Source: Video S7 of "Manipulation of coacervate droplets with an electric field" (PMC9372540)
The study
The authors mix oppositely charged polyelectrolytes, mainly PDDA (a polycation) and ATP, to make liquid coacervate droplets, transfer them from their salty supernatant to deionised water, and examine how the droplets respond to electric fields. This is a cell-free synthetic system; there are no cells or organisms in the frames.

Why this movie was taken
It follows a small isolated group of three neighbouring droplets before and after an alternating (AC) field is turned on, so that individual droplets can be tracked. Confocal time-lapse, single panel. Green is fluorescence from the droplets; other experiments use dye-labelled BSA (CF488A) loaded into the droplets, but the label is not stated for this movie. The text and legend give the field as 17.9 V/cm at 100 kHz, while the matching figure caption says 35.7 V/cm. The field direction is not marked in the frames. A printed label reads Field OFF or Field ON, and the printed clock runs from -10.560 s to 26.784 s, about 0.1 s per distinct image (estimated). Scale bar 5 µm.

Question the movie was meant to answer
What, if anything, happens to the positions and shapes of three neighbouring droplets when the field is switched on?

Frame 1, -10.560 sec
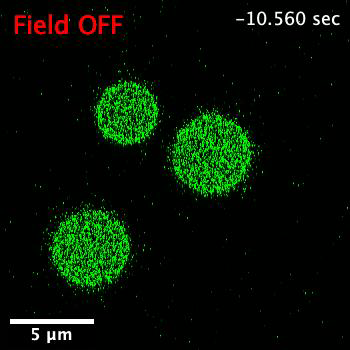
These three droplets are coacervates, cell-free liquid bodies that condense when a polycation, mainly PDDA, pairs with the multivalent anion ATP and releases small counterions. They have no lipid membrane, so interfacial tension alone should hold each one round, and two that touch would normally fuse. In deionised water, PDDA-ATP droplets resist fusion; other work proposes that lost counterions leave a thin, electrostatically cross-linked skin that blocks fusion mainly sterically, while the interior stays liquid [PMC11338219]. 

The experiment asks how an AC field acts on them. At 100 kHz, net electrophoresis should average to nearly zero, but each droplet can polarise, and the induced dipoles could attract neighbours lined up along the field, repel those side by side, or stretch the droplets.

With the field off, the droplets are at baseline: separate and nearly circular, about 3.7, 4.7 and 4.6 µm across, the smaller one about 1.4 µm from its nearest neighbour and the third more than 4 µm from both. Fluorescence fills their interiors without an evident vacuole, so the labelled component, possibly loaded BSA, partitions strongly into the dense phase. Each outer edge is roughly 15–35% brighter than its centre. That could mean some label gathers at the surface, but an optical or display edge effect would look the same, so it does not show the skin. A single frame cannot tell whether they are stationary or drifting.

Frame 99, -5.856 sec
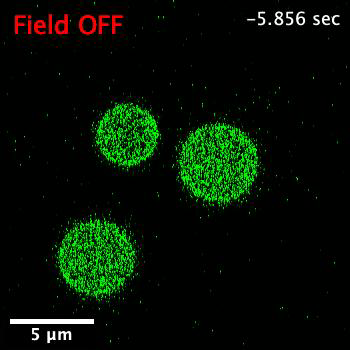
With no field applied, the droplets wander as suspended liquid bodies, which answers the question a single frame could not. Thermal (Brownian) motion is the likely driver. In open water, droplets this size should shift about 1.4–1.5 µm in 4.7 s, but from step to step they wander with only about a third of that diffusivity, which would give 0.8–1.0 µm. The slowing probably means that they lie close to the chamber floor, where water drags more on them. The smaller droplet shifts about 1.3 µm and the other two about 0.7 µm each, with reversals along the way. All three end displaced in broadly the same direction, so slow flow or stage drift may contribute.

There is no sign of sustained attraction. The gap between the smaller droplet and its nearest neighbour widens to about 2 µm, then returns to near 1.5 µm. The smaller droplet also ends about 0.8 µm nearer the third, while the two larger ones keep their spacing.

All three remain separate and round with unchanged diameters, consistent with interfacial tension outweighing thermal deformation. Because they never touch, resistance to fusion remains untested. Any field effect must exceed this wandering.

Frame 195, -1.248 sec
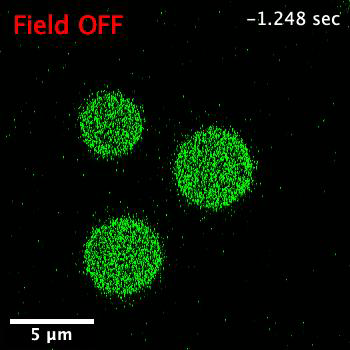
The droplets keep wandering independently with the field still off, and the group rearranges from a close pair plus an outlier into a more evenly spaced triangle. The third droplet travels farthest, about 1.6 µm, and its steps all run toward the side where the second droplet lies. The smaller one moves about 1.1 µm the opposite way, while the second goes out and back for a net 0.4 µm. Uniform flow or stage drift cannot produce these opposing paths, so the common drift suggested earlier is at most a minor part. Thermal motion probably suffices, although the third droplet's persistence could also reflect weak local flow or a long-range interaction.

The gap between the smaller droplet and the second opens from 1.5 to 2.4 µm, while that between the two larger ones closes from about 4.5 to 2.9 µm. Approach alone therefore would not prove field-induced attraction. All three stay round and unchanged in size, with no contact.

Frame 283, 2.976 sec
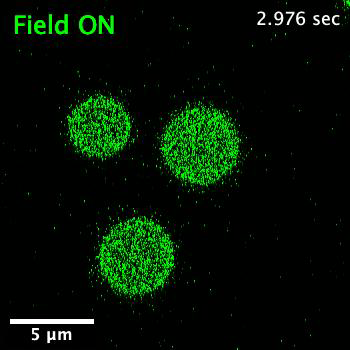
The AC field comes on at clock zero, and the droplets neither jump nor visibly stretch, but the second begins a persistent drift toward the smaller one and partly around the third. The gap to the smaller droplet widens from 2.4 to about 3.0 µm around switch-on, then narrows to 1.9 µm as the second moves about 1.6 µm. The same motion turns the line joining the two larger droplets by about 13°.

Induced dipoles could cause this, either by attracting the first pair if their line of centres lies near the field axis, or by a torque that swings the larger pair toward that axis. If the droplets polarise strongly, I estimate an interaction of only a few thermal energies at this spacing, enough to bias wandering rather than overwhelm it.

The second droplet's run exceeds its earlier behaviour: with the field off it never moved more than about 0.9 µm in 3 s, and its measured diffusivity predicts about 0.6 µm. That points to a driven motion, but not to its cause. The smaller droplet retreats about 0.5 µm instead of approaching, and a 1.5 µm gap already occurred without a field. The third droplet also moves toward the second, and their gap falls from about 3.5 to 3.0 µm. All three stay round, as expected if interfacial tension exceeds electrical stress.

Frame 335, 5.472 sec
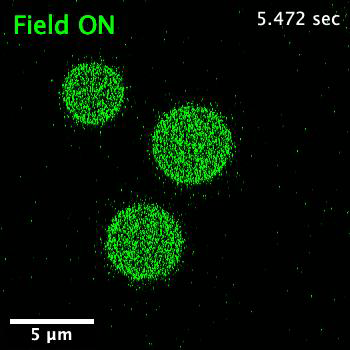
The approach the second droplet began after switch-on does not hold, so attraction along that pair's line of centres now looks less likely than the earlier note allowed. The smaller droplet instead travels about 2 µm sideways and away, opening their gap from 1.9 to 2.4 µm and turning their line of centres by about 17°. Meanwhile the two larger droplets close unsteadily from 3.0 to 1.8 µm, the nearest they have been at any of the compared times, mainly because the third advances about 1 µm.

Induced dipoles could do both if the field axis lies nearer the line joining the larger pair, since side-by-side neighbours repel and their line of centres rotates toward the field. That is a guess. The smaller droplet's run is nearly three times the displacement its own field-off wandering predicts for this time, and larger than any it made then. Still, from about 3.8 s all three move broadly the same way, so weak flow or stage drift may contribute.

All stay round, unchanged in size and apart, showing no resolvable electrical stretching.

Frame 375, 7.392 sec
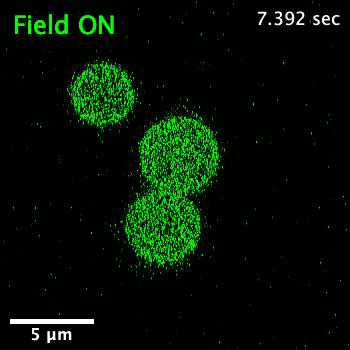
The two larger droplets now attract each other and meet, the strongest sign so far that the field acts on them. Their gap closes from 1.8 µm to nothing, slowly at first, then at about 1 µm/s from roughly 6 s, and at more than 2 µm/s over the final 0.3 s. Dipole attraction would speed up this way, because the force rises steeply as the gap narrows. Brief closings near 1 µm/s also occurred without a field, but none lasted: in no 1.5 s of field-off wandering did any pair close by more than about 1.2 µm, against about 2 µm here. The second moves about 1.0 µm and the third about 1.5 µm, largely toward each other and each well above its expected thermal displacement, so common drift cannot explain the meeting.

The lines joining the second droplet to each neighbour turn 11–13° in opposite senses, toward a similar direction. That fits alignment with a shared field axis, though the second's own movement contributes to both.

Fluorescence now spans the junction through a broad neck, so the surfaces probably touch and any longer-range repulsion has been overcome. Whether the liquids have joined is unclear: both outlines remain nearly circular, and blur or slight overlap in depth could mimic a neck.

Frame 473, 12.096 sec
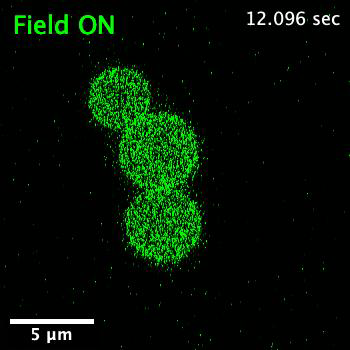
The smaller droplet is now drawn onto the second one, so three separate droplets have become a bent chain, as expected when induced dipoles attract end to end. It does not come in steadily. Their gap holds for about 0.6 s, falls from 1.6 to about 1.0 µm by 9 s, then stalls for nearly 1.5 s before closing at about 1 µm/s, with contact near 11.8 s. During the stall their line of centres lies 50–58° from the smaller droplet's eventual target, the line of the larger pair. For dipoles along a field the radial pull vanishes near 55°, so a stall there would be expected if the field axis lies near that line, and closing resumes as the angle falls below about 50°. The third droplet ends almost where it began.

The chain also straightens: its bend falls from about 64° to 33°, about half from the smaller droplet's link turning 15° and half from the larger pair turning 16° the other way.

The larger pair stays in contact without merging. Their centres remain about 4.3 µm apart and both stay round for 4.7 s. Their junction is about 1.4 times as bright as either interior, like two bright edges overlapping. That suggests both surfaces persist, though overlap in depth could add to it. In a companion movie, coacervate droplets in their own supernatant and several times wider round up within 0.5 s once they fuse, so these would be expected to relax faster. Dipole attraction probably holds the pair together while a cross-linked surface blocks coalescence.

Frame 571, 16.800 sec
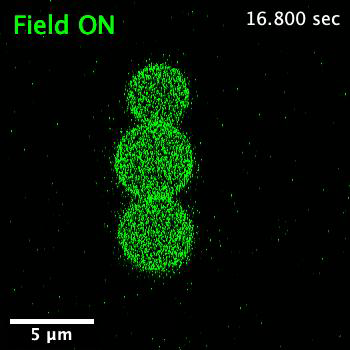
The induced dipoles now pull the bent chain into a nearly straight row, the lowest-energy arrangement for polarised droplets lying head to tail along a field. The smaller droplet pivots about 40° around the second without losing contact. Nearly half of that turn comes in the first 0.8 s, about three times what field-off diffusion would give in that time, and the chain's bend falls from about 33° to 14°, then to nearly zero by about 14.4 s.

The straight row, still tilted by about 10°, next turns largely as a unit toward the line the larger pair held at the start, passes it slightly and then wobbles by only a few degrees. This strengthens the guess that the field axis lies near that line.

The pivot means the contact can slide or roll, so no rigid bridge has formed. All three droplets stay round and the centre spacings hold near 3.9 and 4.3 µm. The larger pair has now gone more than 9 s without merging. That favours a surface barrier over slow viscous flow, since other work finds the interior of such water-treated droplets still liquid and little changed in viscosity [PMC11338219].

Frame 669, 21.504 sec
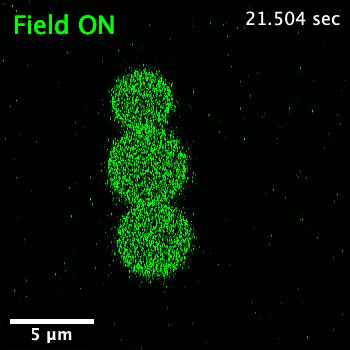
The three droplets have settled into a stable chain, apparently a steady state in which dipole attraction keeps them lined up while their surfaces still prevent merging. As a unit, the chain drifts only about 0.6 µm, within thermal expectation, and its axis turns about 6° with small reversals along the way.

Such a slow turn could be Brownian for a body 12–13 µm long, so it doesn't by itself show that the field holds the axis. The joints are more telling. I estimate that a freely pivoting smaller droplet would swing about 13° in 4.7 s and the chain's bend would change by more than that, yet the bend stays within about 5° most of the time, reaching 8–9° only briefly. A restoring dipole torque probably explains this, although contacts that have stiffened since the earlier pivot could do the same; switching the field off would separate the two.

Centre spacings hold near 3.9 and 4.3 µm and all three stay round, so coalescence isn't progressing even after more than 14 s of contact for the larger pair. That makes slow viscous merging less likely and favours a surface barrier. Contact time alone cannot prove one, because in a companion movie unstabilised, much larger droplets also appear to rest against each other for more than 20 s before fusing.

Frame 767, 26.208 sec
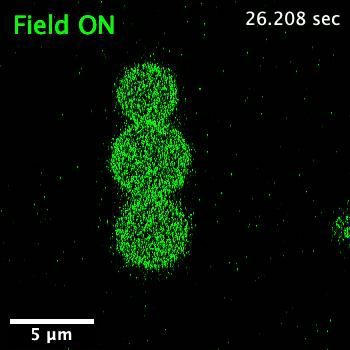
The chain keeps its head-to-tail alignment while its joints still flex, as expected for droplets held in a dipole energy well but shaken by thermal motion. The smaller droplet swings so that the bend opens to about 10° by 22.9 s, fluctuates between 4° and 9° for about a second, then closes to a few degrees by the end. The statistics since about 15 s say more than this one excursion. Over 0.1 s the bend changes almost as much as for freely pivoting droplets, but it stops spreading after 1–2 s, at about 6°, where free droplets would have reached 15° or more by 3–4 s. Quick small motion with a bounded range fits a restoring torque, probably from the dipoles, and makes stiffened contacts a poor explanation for the straightness.

All three stay round, with centre spacings near 3.9 and 4.3 µm, so the larger pair has now spent about 19 s in contact without coalescing. The chain drifts only about 0.4–0.5 µm.

Another droplet edges into view from about 22.8 s, more than 11 µm to the chain's side. Dipole forces should be negligible at that distance, so thermal motion or weak flow probably brought it. With the field still on, this movie cannot show whether the chain would come apart without it.

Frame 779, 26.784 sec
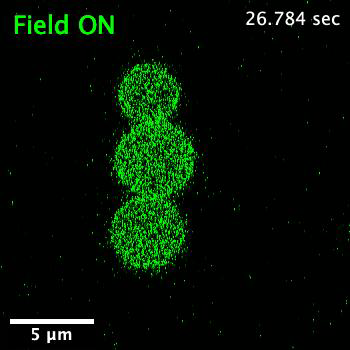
The dipole-bound chain ends the movie intact but flexing again. Over 0.58 s its bend opens from about 1° to 10°, as the second droplet shifts roughly 0.3 µm to one side and the third about 0.2 µm to the other. These steps are within thermal expectation. Most of the change is at the larger pair's joint, which turns 6–7°, so even this oldest contact is probably not rigidly bridged. The movie stops before any return, so this bend cannot itself show a restoring torque.

All three droplets stay round at unchanged spacings of about 3.9 and 4.3 µm, leaving the larger pair unfused after some 19.5 s. The neighbouring droplet retreats from the chain and almost leaves view, showing no attraction at that distance.

Overall, three wandering droplets became an aligned chain under the AC field without resolvable stretching or merging. Induced-dipole attraction plus a surface barrier explains this best, but with no field axis marked, no return to field-off and only one trio, this movie alone leaves the mechanism an inference. Companion movies support it: with a stated field direction, droplet chains lie along the field, and chains left with the field off loosen and scatter over about 10 min without obvious merging.

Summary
These membrane-free coacervate droplets form when oppositely charged polyelectrolytes, mainly PDDA and ATP, condense into a liquid whose interfacial tension rounds it. With the field off (-10.560 s to 0 s), the three droplets wander separately, probably by thermal motion slowed by a nearby surface, with gaps opening and closing between about 1.2 and more than 4 µm. After the AC field starts at 0 s, the droplets show no immediate jump, but their runs grow longer and more directed. At 2.976 s they are still apart and their approaches are ambiguous. The two larger droplets then accelerate together and meet by 7.392 s. The smaller one stalls for nearly 1.5 s about 1 µm from the second, joins it near 11.8 s, pivots around it, and the trio is nearly straight by about 14.4 s. The chain persists to 26.784 s, drifting and flexing by up to about 10°. All three stay round and unmerged. The best explanation is that the field polarises each droplet and the induced dipoles attract end to end, while a cross-linked surface layer probably prevents fusion, as proposed for PDDA-ATP droplets in deionised water [PMC11338219].

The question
The movie answers this partly. What happens is clear: three separate droplets become a touching, nearly straight chain while the field is on, with no resolvable change in size or elongation. Frames at -10.560 and 2.976 s show them apart, 7.392 s shows the first contact, and 21.504 and 26.784 s show the lasting chain. That the field causes this is likely but unproven by this movie alone. The sustained closing, lasting contact and straightening did not occur during 10.56 s of field-off wandering, and soon after switch-on the second and then the smaller droplet made longer runs than either had made in the same time with the field off. However, those early runs did not bring contact and common flow may have contributed, the field axis is unmarked, the field is never switched off again, and only one trio is followed. Companion movies fill some gaps: chains lie along a stated field direction, and chains with the field off scatter over about 10 min.

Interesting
1. The larger pair stays unfused through about 19.5 s of contact, and its junction stays about 1.4 times as bright as the interiors, like two overlapping bright edges that never dissolve. I am confident of the non-fusion and fairly confident of a surface barrier: related work finds the interior still liquid and charge repulsion insufficient, so the block is probably steric [PMC11338219]. Bleaching one droplet would test exchange across the junction; adding salt should weaken the cross-linked skin.

2. The joints flex almost freely over 0.1 s, yet the bend stops spreading at about 6° after 1–2 s. This fits a dipole well acting on contacts that can slide, perhaps on a thin water film. I am fairly sure of the bounded motion but unsure of the film. Tracking joint angles before and after switch-off, at several field strengths, would separate dipole torque from adhesion.

3. Centre spacings (about 3.9 and 4.3 µm) fall about 0.35 µm short of the summed radii (about 4.25 and 4.65 µm). Flattened, soft contacts could do this, but flattening alone would not make the junctions brighter than the interiors. Overlap of droplets at slightly different depths, blur, or label gathered at the surfaces might. Confidence is low; fast, high-resolution z-stacks could decide.

